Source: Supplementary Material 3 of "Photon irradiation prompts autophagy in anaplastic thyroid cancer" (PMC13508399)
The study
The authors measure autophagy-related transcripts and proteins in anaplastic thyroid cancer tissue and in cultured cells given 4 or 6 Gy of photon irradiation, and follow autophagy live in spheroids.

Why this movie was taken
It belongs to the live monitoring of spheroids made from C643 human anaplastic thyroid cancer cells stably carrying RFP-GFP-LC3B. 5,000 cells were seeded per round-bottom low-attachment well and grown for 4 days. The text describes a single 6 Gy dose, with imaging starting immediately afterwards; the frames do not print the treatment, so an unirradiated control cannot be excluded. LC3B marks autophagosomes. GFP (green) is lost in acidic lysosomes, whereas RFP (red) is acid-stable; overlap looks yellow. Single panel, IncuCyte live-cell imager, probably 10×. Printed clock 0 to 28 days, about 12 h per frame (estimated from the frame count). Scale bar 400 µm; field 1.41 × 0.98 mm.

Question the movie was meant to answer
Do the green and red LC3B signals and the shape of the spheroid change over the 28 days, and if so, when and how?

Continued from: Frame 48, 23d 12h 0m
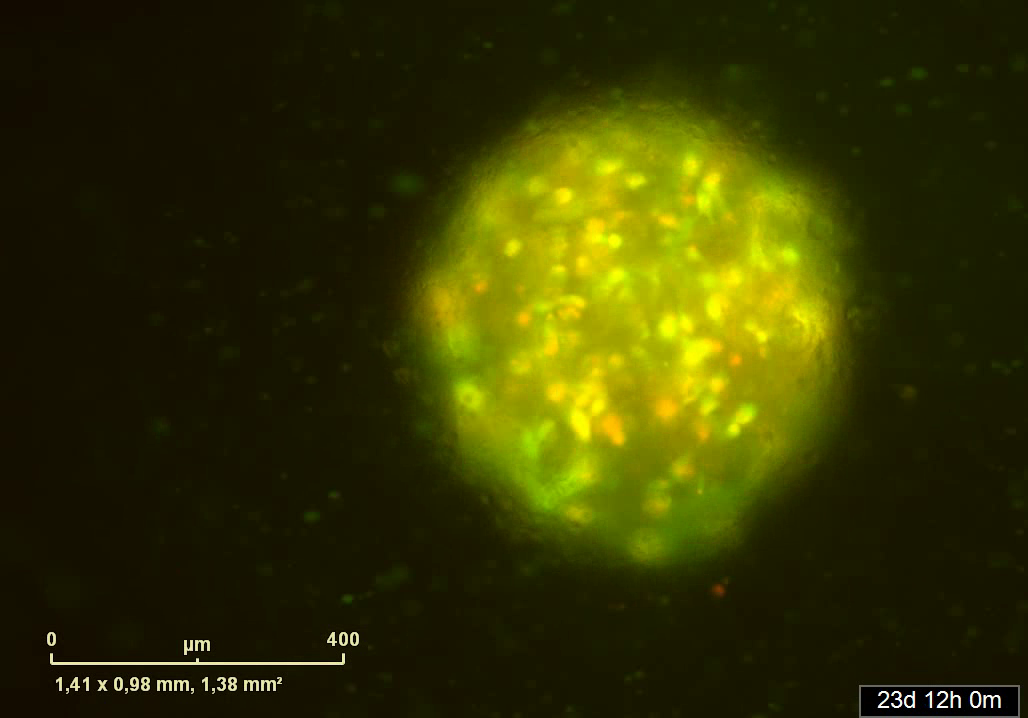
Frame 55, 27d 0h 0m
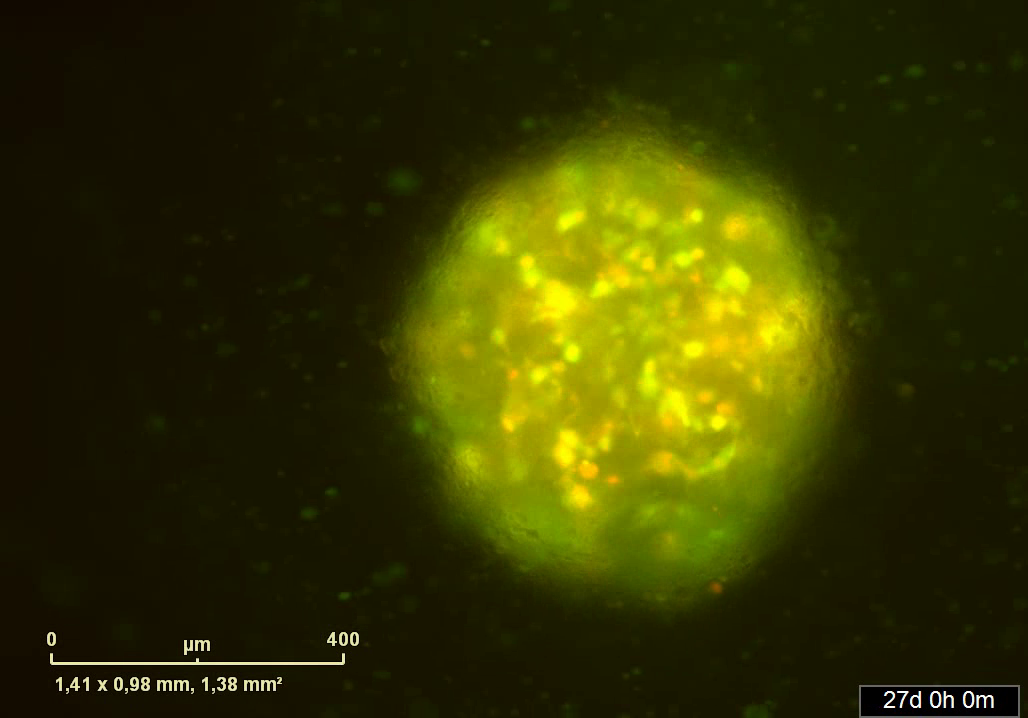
The spheroid keeps its mixed LC3B state through day 27 while small groups of near-surface cells continue to remodel. The RFP-rich cluster remains traceable, but its larger bodies give way to smaller, compact RFP-dominant ones beside dual-signal cells. This fits shrinking or fragmenting cells that retain acid-stable RFP, although death is not shown directly. Nearby, GFP-rich cells form a thin, curved line by days 26.5 to 27, probably elongating along their neighbours, so some cells still change shape late.

Outside the rim, faint clumps and granular bodies now form a patchy fringe some tens of micrometres wide that the smooth margin of day 10 lacked. The spheroid is probably shedding dying cells that have lost most reporter, though trapped debris is possible. Irradiated HCT116 spheroids likewise stay dense while dead cells detach from their outer layers (PMC6997397), but this fringe alone does not show that radiation caused it.

The spheroid drifts gradually by about 50 µm relative to debris, with recognisable cell groups travelling together, so it remains cohesive. The GFP-rich rim sector, clear through day 25, becomes diffuse by day 27; a slight roll may have carried it out of focus, so its loss does not prove acidification.

Day 24's deeper view again shows a dual-signal core. The bright body stays near 0.6 mm wide, without clear regrowth or breakup.

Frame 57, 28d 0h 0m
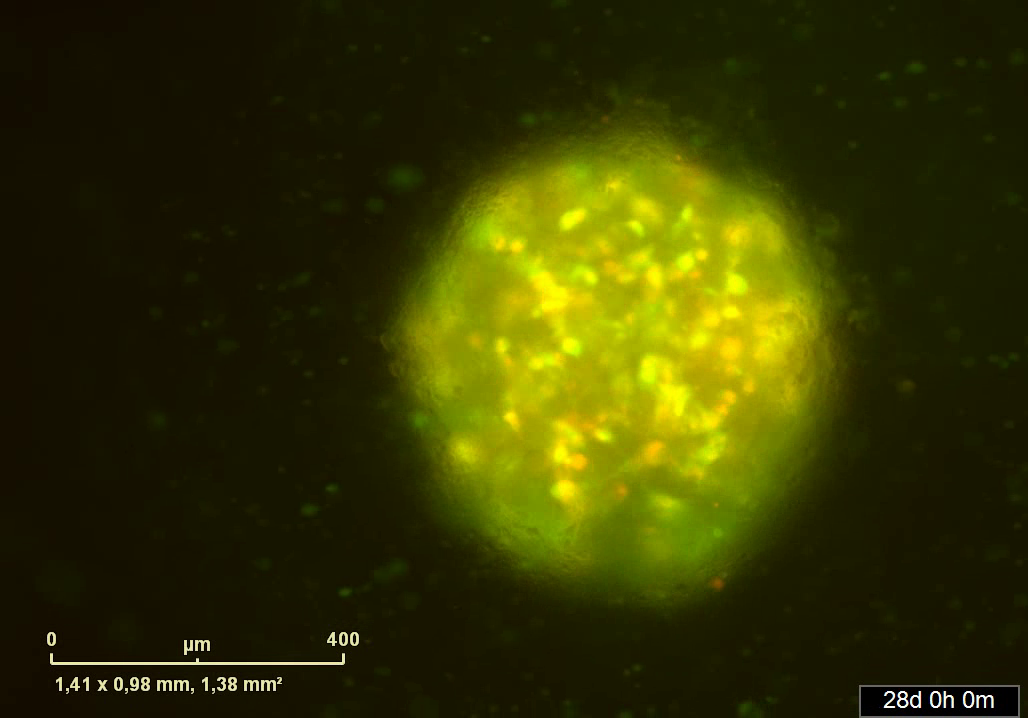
The spheroid ends the movie in the same mixed LC3B state, while its near-surface cells keep changing shape within half a day. The thin, curved line of GFP-rich cells shortens into a broader patch by day 27.5 and stays patchy at day 28, so the elongation I described did not last. Those cells probably retracted or separated, though a slight tilt could contribute. Elsewhere, small GFP-rich cells look crescent- or spindle-shaped by day 28, while a rounded RFP-dominant body persists beside dual-signal cells. Some cells therefore still remodel while others, possibly dying, hold mainly acid-stable RFP. The faint fringe of granular bodies still surrounds the rim, so any shed material stays close by.

The diameter remains near 0.6 mm. Across 28 days RFP stays nearly steady while GFP falls to a low at day 4.5 and then returns. The rim regains its starting balance by day 7 and the core by about day 15, and both end richer in GFP than they began, without clear regrowth or breakup. One spheroid without a matched control cannot attribute this to radiation, or separate altered autophagic flux from reporter turnover and death.

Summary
C643 cells cohere into a spheroid about 0.6 mm across and carry LC3B with a tandem tag. GFP and RFP shine together near neutral pH, while acid in lysosomes quenches GFP and leaves RFP. The ratio therefore reports where LC3B sits, but not autophagic flux by itself.

At day 0 most bright cells carry both signals. RFP then stays nearly steady while GFP falls, from about day 1, to a low at day 4.5; around the core it drops by more than half, and the rim loses some too. From day 5 GFP returns at all depths, faster at the rim, which makes a nearly continuous outer shell by day 7.5 around an RFP-rich core. The core loses its strong RFP dominance by day 9 to 9.5 and its last mild excess by about day 16. From then to day 28 the spheroid stays a mosaic of dual-signal, GFP-rich and RFP-dominant cells, and small near-surface groups keep remodelling. It shifts and turns as one cohesive body, including between days 12 and 13. Late on, a faint granular fringe gathers outside the rim, without clear regrowth, invasion or breakup.

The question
Partly answered. The LC3B signals change mainly through GFP. The ratio of RFP to GFP at the centre rises from 1.15 to about 2.1 at day 4.5, then falls to 1.55 at day 7.5, 1.3 at day 9.5, 1.2 at day 14 and about 0.97 from day 20. The rim goes from 1.0 to 1.7 and back to 1.0 by day 7, ending near 0.85. Days 0, 4.5, 7.5, 9.5 and 16 show the sequence. The spheroid's shape barely changes: its margin smooths, it becomes slightly rounder and its bright body stays within about 2% of 0.6 mm, while a dim fringe grows around it by days 24 to 28. Display scaling and shifting focus make the exact values approximate. Without a stated treatment, a control or a flux assay, the movie cannot show that radiation altered autophagy.

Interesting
1. Core and rim turn back together after day 4.5, but the rim regains its starting balance by day 7 and the core only around day 15. Better-nourished outer cells may recover faster, or overlying cells may mask the core. I am fairly sure of the order, less of the cause. Sectioned spheroids stained for LC3B, p62 and hypoxia, with and without bafilomycin, would test it.

2. GFP falls and returns while RFP hardly moves, and the spheroid ends richer in GFP than it began. Changed delivery to lysosomes, changed reporter synthesis, weaker acidification or expansion of high expressers could explain it. I am confident of the direction, not of the mechanism. Reporter mRNA, a lysosomal pH dye and a bafilomycin clamp at days 0, 4.5 and 20 would separate these.

3. Compact RFP-dominant bodies lie directly beside GFP-rich cells from about day 9 to day 28. They could be cells with active delivery to lysosomes, dying cells or engulfed remnants. I am confident of the mosaic but unsure of their identity. Caspase and membrane-integrity dyes, lysosomal markers and single-cell tracking in confocal stacks would separate these.

4. Width stays near 0.6 mm for four weeks while a faint fringe appears outside the rim. Balanced division and shedding, or arrest with slow death, could explain this. In irradiated HCT116 spheroids dead cells detach from the outer layers while the body stays dense (PMC6997397). I am confident of the stable width, but thickness and cell number are unmeasured. EdU labelling, propidium iodide, viable-cell counts and unirradiated spheroids would discriminate.

